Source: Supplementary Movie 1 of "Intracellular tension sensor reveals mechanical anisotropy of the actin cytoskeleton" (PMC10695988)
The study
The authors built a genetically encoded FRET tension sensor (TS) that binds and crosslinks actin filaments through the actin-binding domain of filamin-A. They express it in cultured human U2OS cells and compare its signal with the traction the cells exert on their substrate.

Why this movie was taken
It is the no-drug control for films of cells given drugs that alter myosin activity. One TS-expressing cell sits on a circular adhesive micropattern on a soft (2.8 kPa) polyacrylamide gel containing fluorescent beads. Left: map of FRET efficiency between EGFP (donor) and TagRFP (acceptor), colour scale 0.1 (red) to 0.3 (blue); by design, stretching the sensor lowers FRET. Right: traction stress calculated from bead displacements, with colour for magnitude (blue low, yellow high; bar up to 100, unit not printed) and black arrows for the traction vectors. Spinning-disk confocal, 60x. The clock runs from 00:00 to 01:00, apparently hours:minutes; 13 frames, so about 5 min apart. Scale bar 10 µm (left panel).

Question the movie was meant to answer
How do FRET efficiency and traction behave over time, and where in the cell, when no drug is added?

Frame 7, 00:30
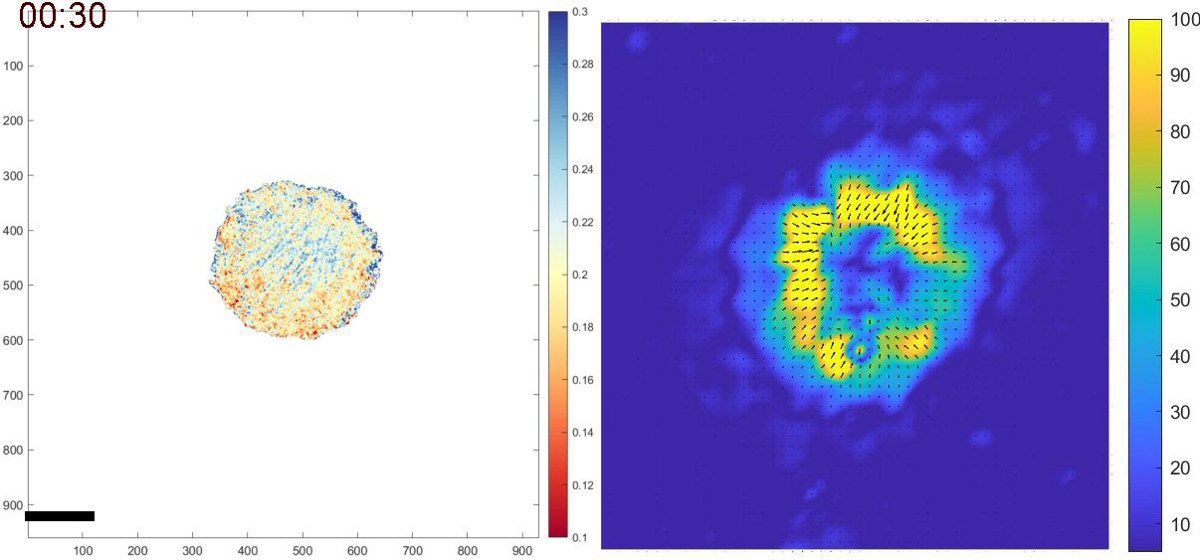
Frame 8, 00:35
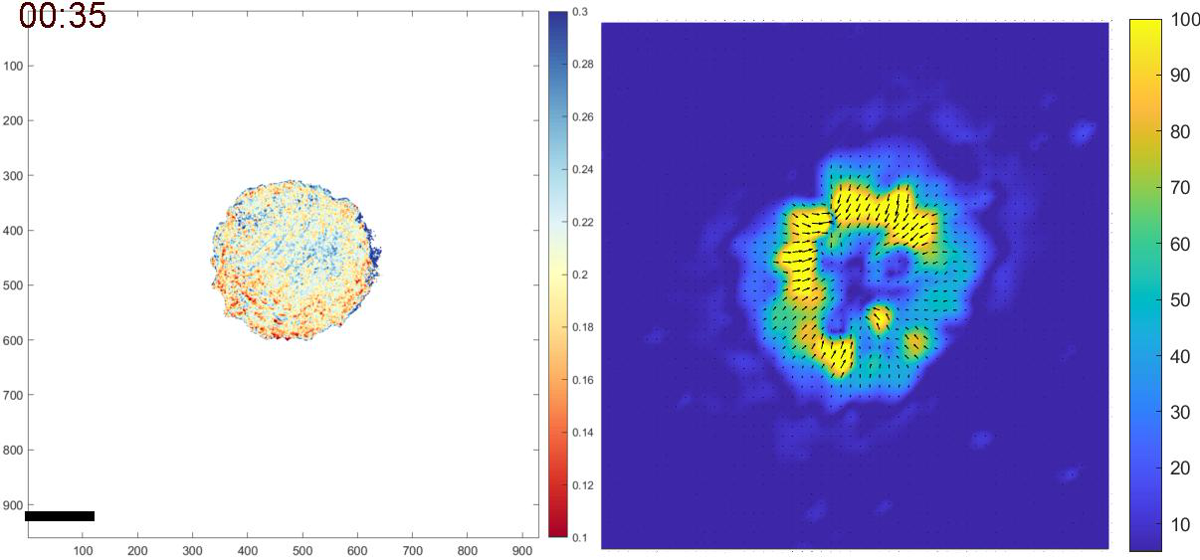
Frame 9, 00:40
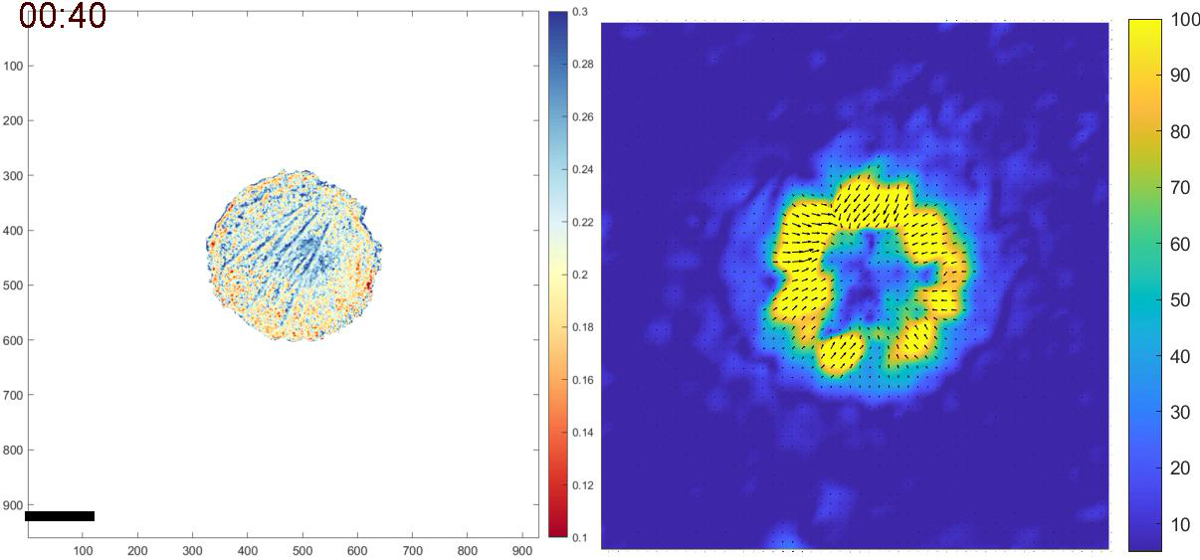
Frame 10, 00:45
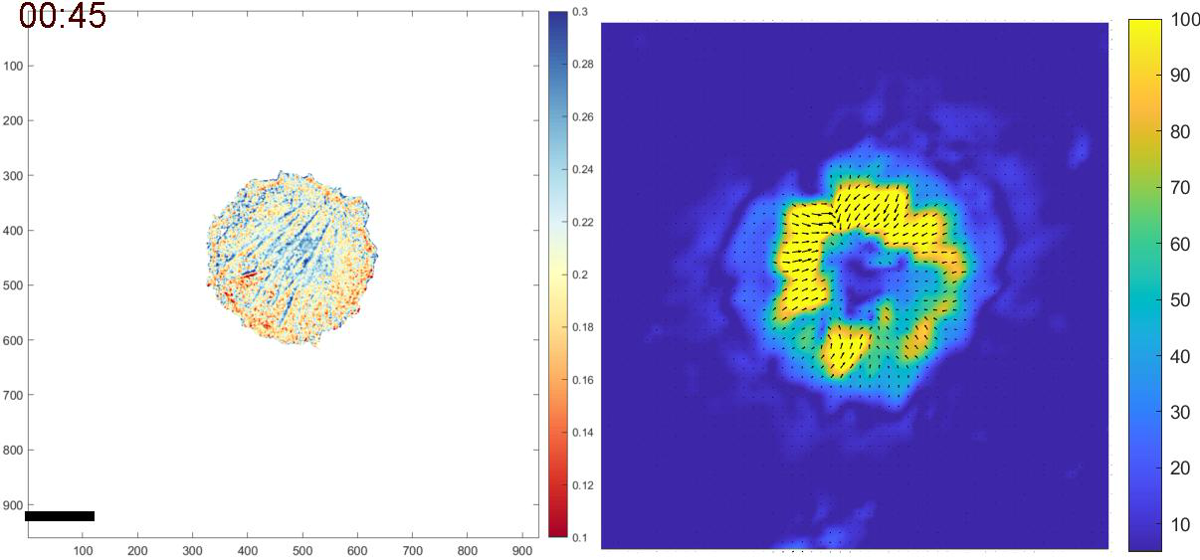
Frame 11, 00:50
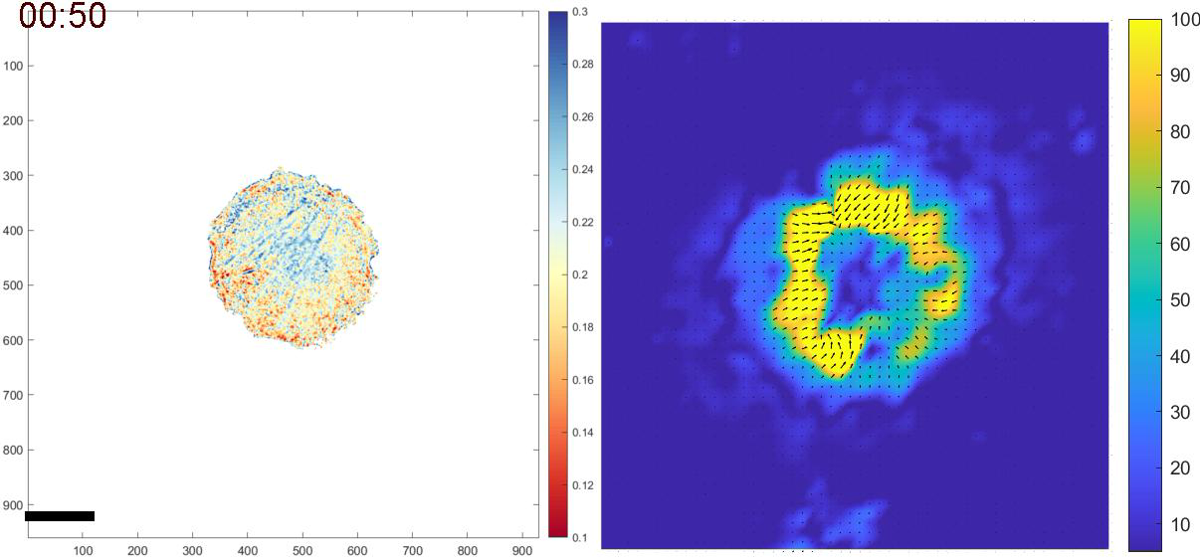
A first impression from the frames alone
Abrupt state change at 00:40: FRET and traction rise together, the cell spreads and the streaks fan out. Between 00:35 and 00:40 mean FRET makes its largest rise, saturated traction expands around most of the ring, the upper edge moves outward, the very high FRET rim mostly disappears, and the interior streaks become sharp and steeper. By design, more load on the sensor should lower FRET. One biological reading is that myosin load moves into bundles and adhesions and shields the filamin-type crosslinks elsewhere. Refocusing or a change in registration could also alter all the readouts at once. The fan and the outward upper edge persist in the new FRET maps at 00:45, so part of the change lasts beyond one bad frame.

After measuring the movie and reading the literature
Jump at 00:40 may be a recording break
In one drug-free cell the sensor signal, internal streaks and outline all jump between 00:35 and 00:40, but the fine pattern changes as much in that one step as it normally does in about half an hour and later traction maps are exact copies of earlier ones, so a pause or refocus in the recording is more likely than a sudden mechanical event, though this could not be tested directly.

What could not be tested comes first. The raw donor, acceptor and bead images and time stamps are not supplied, so neither a pause, a focus step nor a true mechanical event can be shown directly. Everything below concerns one step in one cell.

The jump is in the pixels. Mean FRET goes from 20.5 to 22.0%, the largest of 12 steps, most at the cell centre. Area grows about 7% and the upper edge moves outward. Streaks become sharper and steeper, by about 10 degrees against well-oriented earlier frames. Strong traction covers about twice the area. The high-FRET rim had already been thinning.

Two findings change its meaning. First, the traction panels at 00:45-01:00 are pixel-identical to 00:00-00:15, 4 of 4. Only nine traction maps exist, so nothing can be said about traction after 00:40.

Second, the FRET maps form two blocks, frames 1-8 and 9-13. Within a block the fine actin pattern loses similarity gradually, from 0.38 at 5 min to 0.13 at 30 min; across 8|9 it is already 0.15 at the first step and stays flat. One nominal 5-min step thus equals about 25-30 min of normal turnover. I infer a pause, a refocus or both, at about 65%.

Several measurements go against that. Traction maps show no matching break, and far-field noise is nearly as high in frames 2 and 3. The new fan and outline last. Movie 3's known gap did not lower the same fine-pattern score, in a noisy map. A genuine fast reorganisation remains at about 25%.

The paper already plots the step. Supplementary Fig. 8a matches the movie's FRET with r=0.999 when frame 1 is placed at 5 min. The jump is its 45-min point; similar high points occur at 0 and 70 min. The text calls FRET and traction constant.

Load shielding by bundles is poorly supported. In its favour, plotted traction rises at 2 of 2 FRET jumps if points are paired by index, but 1 of 2 by clock, and the pairing is uncertain. Over 28 points FRET and traction are uncorrelated, and the traction step is of ordinary size. FRET rises at every radius, and calyculin, which raises traction, lowers FRET. Neither of the 2 other movies, both drug films, shows a spontaneous joint rise. Seven searches found no published equivalent.

Verdict: a real discontinuity in the data, more likely of acquisition than of mechanics. Traction panels from 00:45 onward must not be compared with FRET.

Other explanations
1. Real fast reorganisation within 5 min at constant focus (about 25%). For: the new outline and streak layout last through frame 13; traction maps are continuous apart from amplitude. Against: the fine pattern loses about 25-30 min of memory in one step. Untested without raw images.
2. Myosin load shifting to bundles and adhesions, unloading filamin-like crosslinks so that FRET and traction rise together (about 7%, a subset of rival 1). For: signs agree at this step, and by index pairing at 2 of 2 plotted FRET jumps above 1 point (22.6->25.6, 20.5->23.1 Pa). By clock pairing it is 1 of 2 (+2.4, -0.1 Pa). The pairing is not settled. Against: FRET rises at all radii, most at the centre; the bundle-like streaks are themselves high FRET; over the whole trace FRET and traction are uncorrelated (index: level r=0.12, p=0.56, n=28; steps r=0.07, p=0.73; clock: level r=0.11, p=0.60; steps r=0.23, p=0.26); a +3.0 Pa step is about one SD of ordinary steps (2.9 Pa). Calyculin gives the opposite sign (Fig. 2c). No myosin label and no force-insensitive sensor in this movie, so the mechanism is untested.
3. Focus change alone (part of the 65%). For: sharper streaks, brighter centre. Against: outline and layout differ durably.
4. Compression or dimer-proximity FRET, named by the paper as routes to high FRET (under 5%). Not testable from the maps.
5. Display scaling: excluded for FRET; decoded values match the plotted data.

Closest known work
Nearest: PMC10695988 (opened; source). Same: its Supplementary Fig. 8a contains this step, called constant. Differs: myosin activation lowers and inhibition raises FRET, opposite to the joint rise. Left as new: only that the step coincides with a pattern discontinuity and that 4 traction panels are copies, which is a data caution, not biology.
PMC4361753 (passages read): warns that intensity-based FRET depends on settings and bleaching, asks for zero-force controls; no such event. PMC10335361 (passages read): vinculin sensor; bleaching and a 200 nm chromatic focus offset; different sensor. PMC10733408 (passages read): actinin sensor; no spontaneous joint rise in passages read. PMC12082318 (passages read): commentary on the source; nothing found on the control time course. PMC4352062 and PMC12494029 (titles/abstracts only): U2OS bundle loads from traction models; oscillating traction with a FRET kinase sensor. Eight searches (37 and none beyond these seven listed calls) returned no paper reporting spontaneous traction bursts that raise FRET in an actin-crosslinker sensor.

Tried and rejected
Persistence of the traction rise: cannot be tested, 4 of 4 later panels are copies. Rotating the nine traction maps to start with map 9, or reversing them: worse fit to the plotted trace than the order shown. General positive FRET-traction coupling in the plotted trace: none. In the movie r=0.62 over frames 1-9 but 0.36 over 1-8. Movie 3's gap as positive control for the fine-pattern test: failed. Movie 2 fine pattern: near the floor at many steps, unusable. Far-field bead noise and map registration as signs of a break: weakened, since frames 2-3 are nearly as noisy and the offset can be biological. Not run because the data are not supplied: raw-channel focus, exposure and drift check; time stamps; control sensor; myosin label.

